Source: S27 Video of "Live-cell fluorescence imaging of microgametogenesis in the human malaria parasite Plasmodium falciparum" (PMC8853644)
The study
The authors develop a live widefield fluorescence workflow to film male gametocytes of P. falciparum (NF54 strain, cultured in human erythrocytes) forming microgametes after activation, and use it to examine the effects of drugs on this process.

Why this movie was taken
It belongs to the drug tests. Mature gametocytes were treated with the proteasome inhibitor bortezomib (25 µM, 3 h at 37°C), then activated in ookinete medium at room temperature. Magenta is SiR-tubulin (microtubules), green is WGA-488 (host erythrocyte membrane), blue is Vybrant DyeCycle Violet (DNA); the caption of this file does not list the colours, which are taken from the matching figure. Single panel; each frame is a 2D maximum intensity projection of a 3D stack (0.2 µm steps, 100x objective). There are 4 frames; no clock or scale bar is visible in the frames supplied, and the frame interval and exact time after activation are not stated.

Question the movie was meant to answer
What do the microtubules, DNA, parasite shape and host erythrocyte look like in an activated male gametocyte when the proteasome is inhibited?

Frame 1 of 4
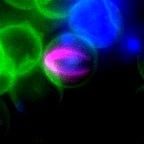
The system is a male gametocyte of *P. falciparum* inside a human erythrocyte. Normally, a drop in temperature together with ookinete medium signals such as xanthurenic acid activates it. Within about 20 minutes the crescent-shaped cell dismantles its subpellicular microtubules and rounds up, replicates its genome three times to 8N, assembles axonemes around the nucleus, breaks out of its host cell and releases up to eight flagellated microgametes. The proteasome removes ubiquitinated proteins and could be needed at several of these steps, so bortezomib tests which of them depend on protein turnover.

Here the parasite is still enclosed: WGA marks an unbroken erythrocyte outline around it, so egress is not evident, although a projection would hide a small hole. That outline is nearly circular, and the SiR-tubulin signal fills almost nine-tenths of its width, only about 1.2 times longer than broad. A mature crescent stretches its erythrocyte, so this parasite has probably already rounded up at least partly, but its own surface is unlabelled. Its microtubules are densest at one side and run from there as two curved bundles around a single, diffuse DNA mass, probably the nucleus; its ploidy cannot be judged. In untreated males of the same study, a spindle joins two opposite poles and axonemes grow from both. One dense side and no visible second pole suggest poorly separated axonemes, but a remnant of the subpellicular array remains possible. The compact DNA-dye spot near the host membrane is of uncertain origin, and the heavily stained neighbouring cell is possibly dying or damaged.

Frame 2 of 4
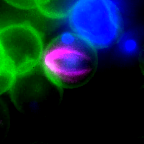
The gametocyte did not visibly advance over this interval. The two SiR-tubulin bundles keep the same curve and still converge at the same side, the WGA-labelled host outline remains unbroken, and the DNA mass between the bundles is neither brighter nor divided. No second microtubule pole has appeared, and the parasite has neither left its host cell nor extended a microgamete.

Microtubules that hold their shape like this are not beating. That does not identify them: fully assembled axonemes in an untreated male of the same study also lie almost motionless inside the host before egress, and a remnant of the subpellicular array would look just as stable. A block caused by lost protein turnover would fit, but with the frame interval unknown, a short gap between frames could also explain the stasis.

The compact DNA-dye spot by the host membrane stays in place while the free stained body outside shifts, so the spot is probably attached to or inside the infected erythrocyte, perhaps as a remnant or vesicle.

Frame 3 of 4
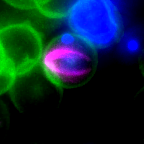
The gametocyte again holds its state. The SiR-tubulin bundles still converge at one side and flank the same undivided DNA mass, and the WGA-labelled host outline remains closed around them. The DNA-dye signal is slightly weaker than at the start, but so is that of the free stained body outside, so dye fading explains it better than loss of DNA. Nothing indicates replication or microtubule disassembly.

A second unchanged interval fits a cell stalled inside its host after at least partial rounding, with microtubules organised from one side. Ubiquitin ligases give candidates for such a block. In *P. berghei*, loss of CDC20, an activator of the ligase APC/C, stops male gametogenesis after axonemes have formed (PMC3285604). Loss of FBXO1, part of an SCF ligase, delays separation of the basal-body centrosomes, leaves axonemes attached to each other and impairs egress (PMC10006092). Axonemes held together at one side of a closed host would resemble the second defect, but that is a guess, because no basal-body marker is used here. General toxicity from the 3 h pre-treatment, or a cell that responded poorly to activation, could look the same.

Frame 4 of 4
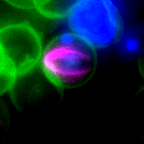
The gametocyte ends the movie in the state in which it began. Its SiR-tubulin bundles still converge at one side and flank an undivided DNA mass, and the WGA-labelled erythrocyte outline is still closed around it. No microgamete has been released. The nuclear DNA-dye signal is about a sixth weaker than in frame 1, and the free stained body outside has faded similarly. This is probably dye loss; a doubling of DNA between the first and last frames should have outweighed it.

Egress needs secreted vesicle contents to break down the vacuole membrane and then the erythrocyte membrane. The closed host outline gives no sign that this last step has happened, but the vacuole membrane is unlabelled, so its state is unknown.

SiR-tubulin is derived from a taxane and can itself stabilise microtubules. However, with the same probe untreated males build a spindle and lengthen axonemes from two poles, so the probe alone is probably not the cause. Two other bortezomib-treated males in the study also have microtubules massed on one side of undivided DNA: a crescent cupping the nucleus in one, curled bundles spreading from one pole inside a round host in the other. That recurrence fits misorganised axonemes under proteasome inhibition, but this movie alone, without a control, cannot establish that bortezomib caused it.

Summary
A mature male gametocyte waits inside its erythrocyte as an elongated cell shaped by subpellicular microtubules. Normally, activation makes it dismantle that array and round up, replicate its genome three times, build axonemes from separating poles, break out of its host and release flagellated microgametes, all within about 20 minutes. Bortezomib tests whether these steps need proteasomal protein turnover.

In frame 1 the gametocyte is enclosed by an unbroken, nearly circular WGA-labelled erythrocyte outline, which its SiR-tubulin signal almost spans. It has therefore probably rounded up at least partly. Its microtubules are massed at one side and run as two curved bundles around a single DNA mass. Frames 2 to 4 show the same arrangement: no second microtubule pole appears, the DNA neither divides nor brightens, the bundles do not beat, and neither egress nor microgamete release occurs. The DNA-dye signal slowly weakens in the nucleus and in a free body outside alike, which is probably dye fading. The parasite stays in one state throughout, probably stalled inside its host with misorganised microtubules. Time can only be given by frame, because the interval and time since activation are not stated. An arrest lasting the full normal period cannot be shown.

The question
The movie answers the question partly. All four frames show a gametocyte with dense microtubules in two curved bundles joined at one side, one undivided DNA mass between them, and a round, closed host outline. Frames 2 to 4 add that this state persists. The parasite's own surface is unlabelled, so its shape is inferred from the tubulin signal and the host.

Untreated males of the study instead form a spindle between two opposite poles and lengthen axonemes from both. Two other bortezomib-treated males share the one-sided microtubules and undivided DNA, so the state is probably not peculiar to this cell.

The movie does not settle whether the bundles are misorganised axonemes, which the round host and the other treated cells favour, or retained subpellicular microtubules, or what the ploidy is. With one cell, no control in the same movie and no time scale, it cannot show that proteasome inhibition caused the state, rather than general toxicity, poor activation or too short a recording.

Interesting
1. The microtubules are strongly polarised, densest at one side of the parasite and thinning toward the other in every frame. Axonemes growing from basal bodies that failed to separate would do this; uneven loss of the subpellicular array is the alternative. In *P. berghei*, loss of the ubiquitin-ligase component FBXO1 delays centrosome separation and impairs egress (PMC10006092). The asymmetry is clear, but its cause is uncertain. Expansion microscopy with basal body and polyglutamylated tubulin markers would separate these.

2. A compact body rich in DNA dye lies beside the host membrane in all frames, apart from the presumed nucleus. Another bortezomib-treated male in the study also has a small DNA-dye body next to its nucleus. It might be a second, dead parasite, a DNA fragment, or an acidic vesicle trapping dye. I am confident that it stays in place, but not of its identity or depth. A nuclear envelope marker, a second DNA dye and DNase treatment after permeabilisation would help.

3. The host's WGA rim is much fainter on its free side than in several neighbouring erythrocytes, and brightest in a lens-shaped patch where an adjoining erythrocyte overlaps it. Overlap in projection is the likely reason for the patch. Elsewhere, WGA stained infected and uninfected erythrocytes almost equally (PMC4194377), so changed host glycans are unlikely to explain the faint rim, though thinning of the membrane before egress cannot be excluded. Isolated infected and uninfected cells could be compared by WGA flow cytometry, with and without bortezomib.

